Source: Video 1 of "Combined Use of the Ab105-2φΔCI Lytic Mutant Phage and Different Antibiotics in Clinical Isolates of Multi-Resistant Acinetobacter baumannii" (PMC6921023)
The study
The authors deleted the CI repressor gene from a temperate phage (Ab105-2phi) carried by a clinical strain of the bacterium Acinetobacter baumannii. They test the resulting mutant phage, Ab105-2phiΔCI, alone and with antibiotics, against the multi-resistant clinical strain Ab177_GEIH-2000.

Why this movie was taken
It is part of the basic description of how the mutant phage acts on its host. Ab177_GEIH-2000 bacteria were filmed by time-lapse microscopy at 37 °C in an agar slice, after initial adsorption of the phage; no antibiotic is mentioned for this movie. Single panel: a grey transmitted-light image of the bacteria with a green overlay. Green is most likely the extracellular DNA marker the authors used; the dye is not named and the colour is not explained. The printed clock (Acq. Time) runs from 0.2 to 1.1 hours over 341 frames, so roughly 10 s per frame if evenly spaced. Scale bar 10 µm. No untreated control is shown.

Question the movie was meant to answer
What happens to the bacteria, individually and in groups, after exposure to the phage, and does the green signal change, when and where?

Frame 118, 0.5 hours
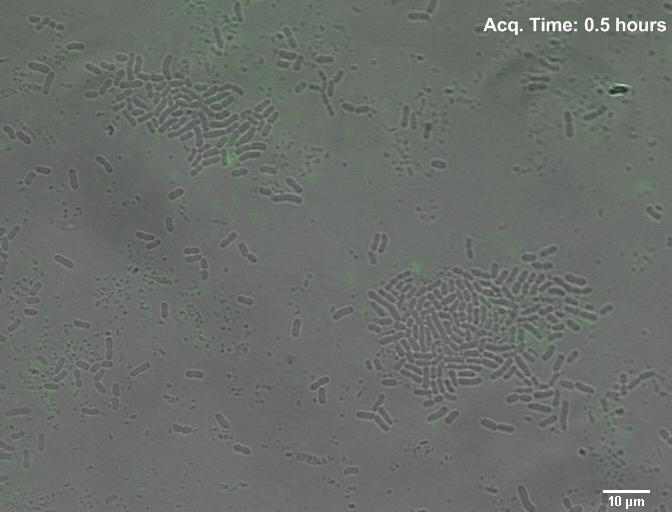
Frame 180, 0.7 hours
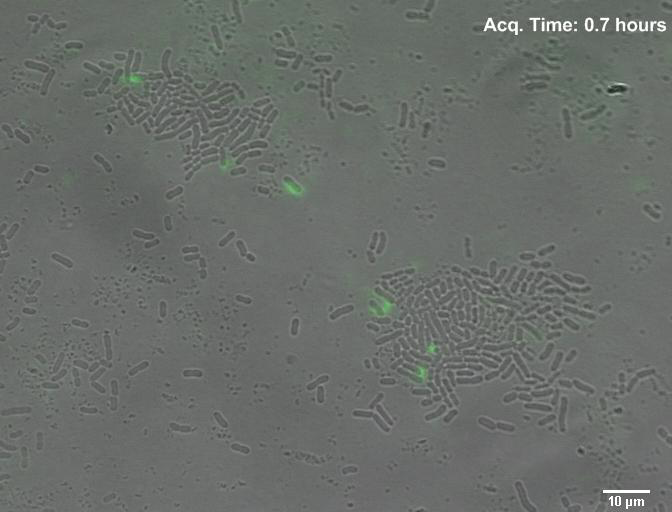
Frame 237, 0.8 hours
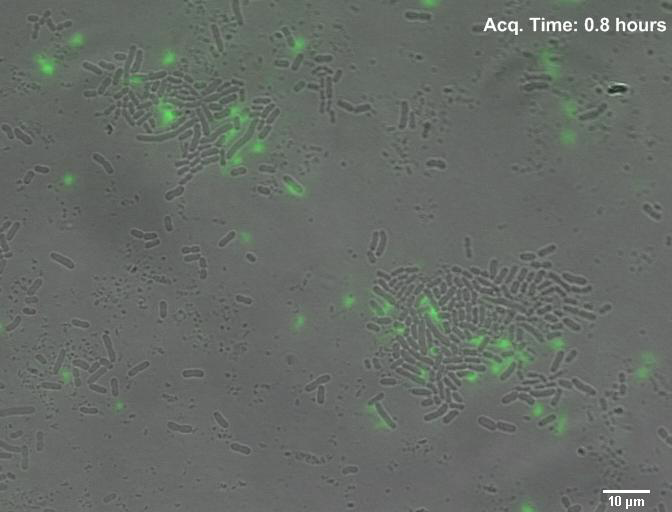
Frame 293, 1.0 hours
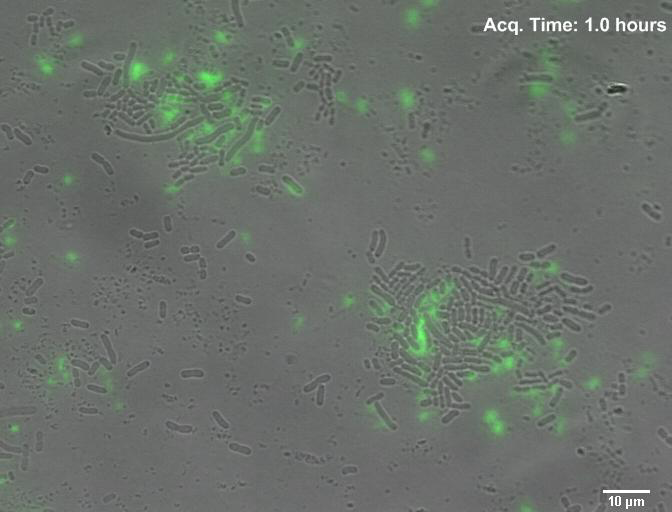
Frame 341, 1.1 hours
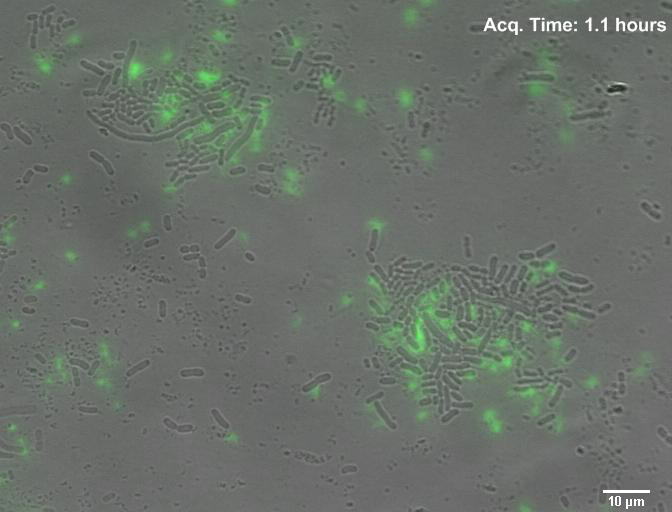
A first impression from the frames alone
Lysis extends step by step along touching cells, building one continuous DNA arc. Seen in frames: marker appears along a long rod near frame 214, adjoining sites are added by frames 243 to 263, and the arc extends along aligned rods by 273 to 292. Most later additions touch an earlier one. Steps of seconds to a few minutes seem too short for a new infection cycle (established: two other A. baumannii phages have latent periods above 20 minutes). Inference: the cells may be related and infected together, or a burst may hasten the next through lost mechanical support, released endolysin or many phages adsorbing at once. Chance clustering among crowded cells and DNA spreading along gaps are also possible.

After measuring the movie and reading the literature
DNA arc forms from neighbouring bursts, probably chance
A glowing arc of DNA in the larger group of bacteria is built as separate rods burst one after another, but within three minutes of a burst (13 of 109) neighbours burst no more often than chance predicts (15.0), so the movie gives no support for one bursting cell quickly setting off the next.

Phage-treated bacteria burst one by one, each leaving a green patch that is probably DNA. In the larger group patches join into a curved band. The first reader suggested lysis travelled along touching cells.

The band is real. Five additions, at frames 213, 239, 262, 269 and 284, build it, and rods disappear where green appears. Area rises in steps, so it is not mainly creeping dye. But growth jumps from one side to another, steps take 70 to 260 s, and a long diagonal rod and a short horizontal rod touching green at frame 239 are still there at frame 341.

Is it more than chance in a crowd? I located 115 sharp onsets, 109 after merging six that appear as doublets. If bursts quickly provoked neighbours, more bursts than expected should be followed by one nearby. Within 5.4 µm, 4 of 109 are followed within 60 s (5.1 expected), 8 within 120 s (10.3) and 13 within 180 s (15.0). A chain of five is ordinary in shuffled data (p=0.18 or 0.56). In the big group, 6 of 40 fall beside a burst of the last 180 s against 6.6 for surviving-cell area. Had 30% of bursts been triggered within 180 s, the pair test would find it in 84% of trials; at 15%, in only 38%.

One result goes the other way. At up to 300 s, 30 of 109 are followed at that distance against 23.1 (p=0.025), and 39 against 28.6 at 6.5 µm (p=0.002). The excess lies outside the groups, 11 of 46 against 4.4 (p=0.002), not in the group with the arc, 11 of 40 against 10.2. Neighbours infected at similar times would give this; a slow effect of one burst on another is not excluded.

In six of six doublets, end-to-end or jointed rods vanish together. I infer undivided cells; one end-to-end pair lysed 280 s apart.

Onsets at clock 37 to 67 min fit one infection round, given the paper's 30 min latent period and its one-step curve. Such scatter is known for single lambda lysogens, 45 to 75 min. Bystander harm by endolysin is reported in Gram-positive cells.

Best reading for the arc: separately timed bursts whose plumes merge. Seen: arc, steps, lost rods, counts. Untested: cause, kinship, endolysin. It rests on one movie without a control. The paper reports the lysis but not its order; Figures 2 and 3 do not show it.

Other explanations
1. Neighbour-triggered lysis (endolysin, lost support, many phages adsorbing at once): about 8%, as a slow or rare effect. For: arc steps adjoin; excess at <=300 s outside the groups. Against: no excess at 20-180 s; none in the group holding the arc at any lag; two touching rods survive 17 min.
2. Shared infection timing or kinship of near neighbours: about 13% for the arc, and the likelier reading of the <=300 s excess outside the groups (inference; kinship not traced). Separately, in 6 of 6 same-frame doublets (f164, 202, 210, 212, 216, 287) end-to-end or jointed rods vanish in the same or next frame; raw pairs <=20 px and <=1 frame 4 vs 1.0, p=0.018. Most simply undivided cells sharing an envelope (inference), but within 10 s a trigger between joined cells cannot be told apart. An end-to-end pair lysing at f258 and f286 is a counter-example.
3. Marker spreading along gaps without new lysis: about 2% as main cause. Rods vanish where green is added.
4. Second infection cycle within the arc: about 1%. First lysis is f155; 30 min later is about f335.
5. Display artefact: about 1%. Flicker is in the grey channel; steps outside the flicker (f164, f267) look alike.

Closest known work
Nearest, opened in passages: PMC3166277. Individual lambda lysogens lyse at widely different times in a uniform environment (wild type 45.4-74.5 min). Same: about 30 min scatter between single cells, which is enough to explain the arc. Differs: induced lysogens; no spatial test in the passages read. Left as new: only a mostly negative neighbour test in one A. baumannii phage movie.
PMC9981463 (opened, passages): endolysin from phage-lysed Gram-positive cells acts on non-infected bystanders within seconds, giving L-forms. It is the proposed mechanism in other bacteria; no fast effect is found here.
PMC4834629 (opened, passages): explosive lysis by a prophage endolysin releases extracellular DNA in P. aeruginosa biofilms; 33 of 156 rods that became round were dividing. Same: sudden rod loss with DNA. Differs: no neighbour trigger in the passages read.
PMC10865782 (opened, passages): lambda holin and polar lysis; my neighbour and daughter words found nothing relevant.
PMC11831127, PMC13082703 (openings only): phage spread in E. coli biofilms at cellular scale; not compared further.

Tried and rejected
Against my reading, all kept: events followed within 300 s exceed chance at three distances (p=0.002-0.025); outside groups 11 of 46 vs 4.4. Outside-group pairs at 130-300 s: 9 vs 3.8 at 25 px (p=0.007), 10 vs 4.3 at 30 px (p=0.005). Big-group surviving-cell test at 4.3 µm and 300 s: 10 vs 6.3, p=0.089. Before merging doublets, pairs within 5.4 µm: 30 s 7 vs 3.6 (p=0.06), 300 s 41 vs 30.4 (p=0.014); after merging and location strata, 300 s is 32 vs 28.1 (p=0.19). Merging was decided after seeing the doublets and removes same-frame events from the test.
First surviving-cell test (300 s, 29 vs 17.1, p=0.002) used a poor mask and pooled areas; the area-matched version gives 29 vs 22.2, p=0.058.
Limits: three onsets before frame 140 unused; the detector can merge events within 7 px and 6 frames and miss weak ones on green background; 109 events against the paper's 'more than 300'. The small group (22 events) has little power. Lineages and all touching rods were not traced. A check failed on a missing module.

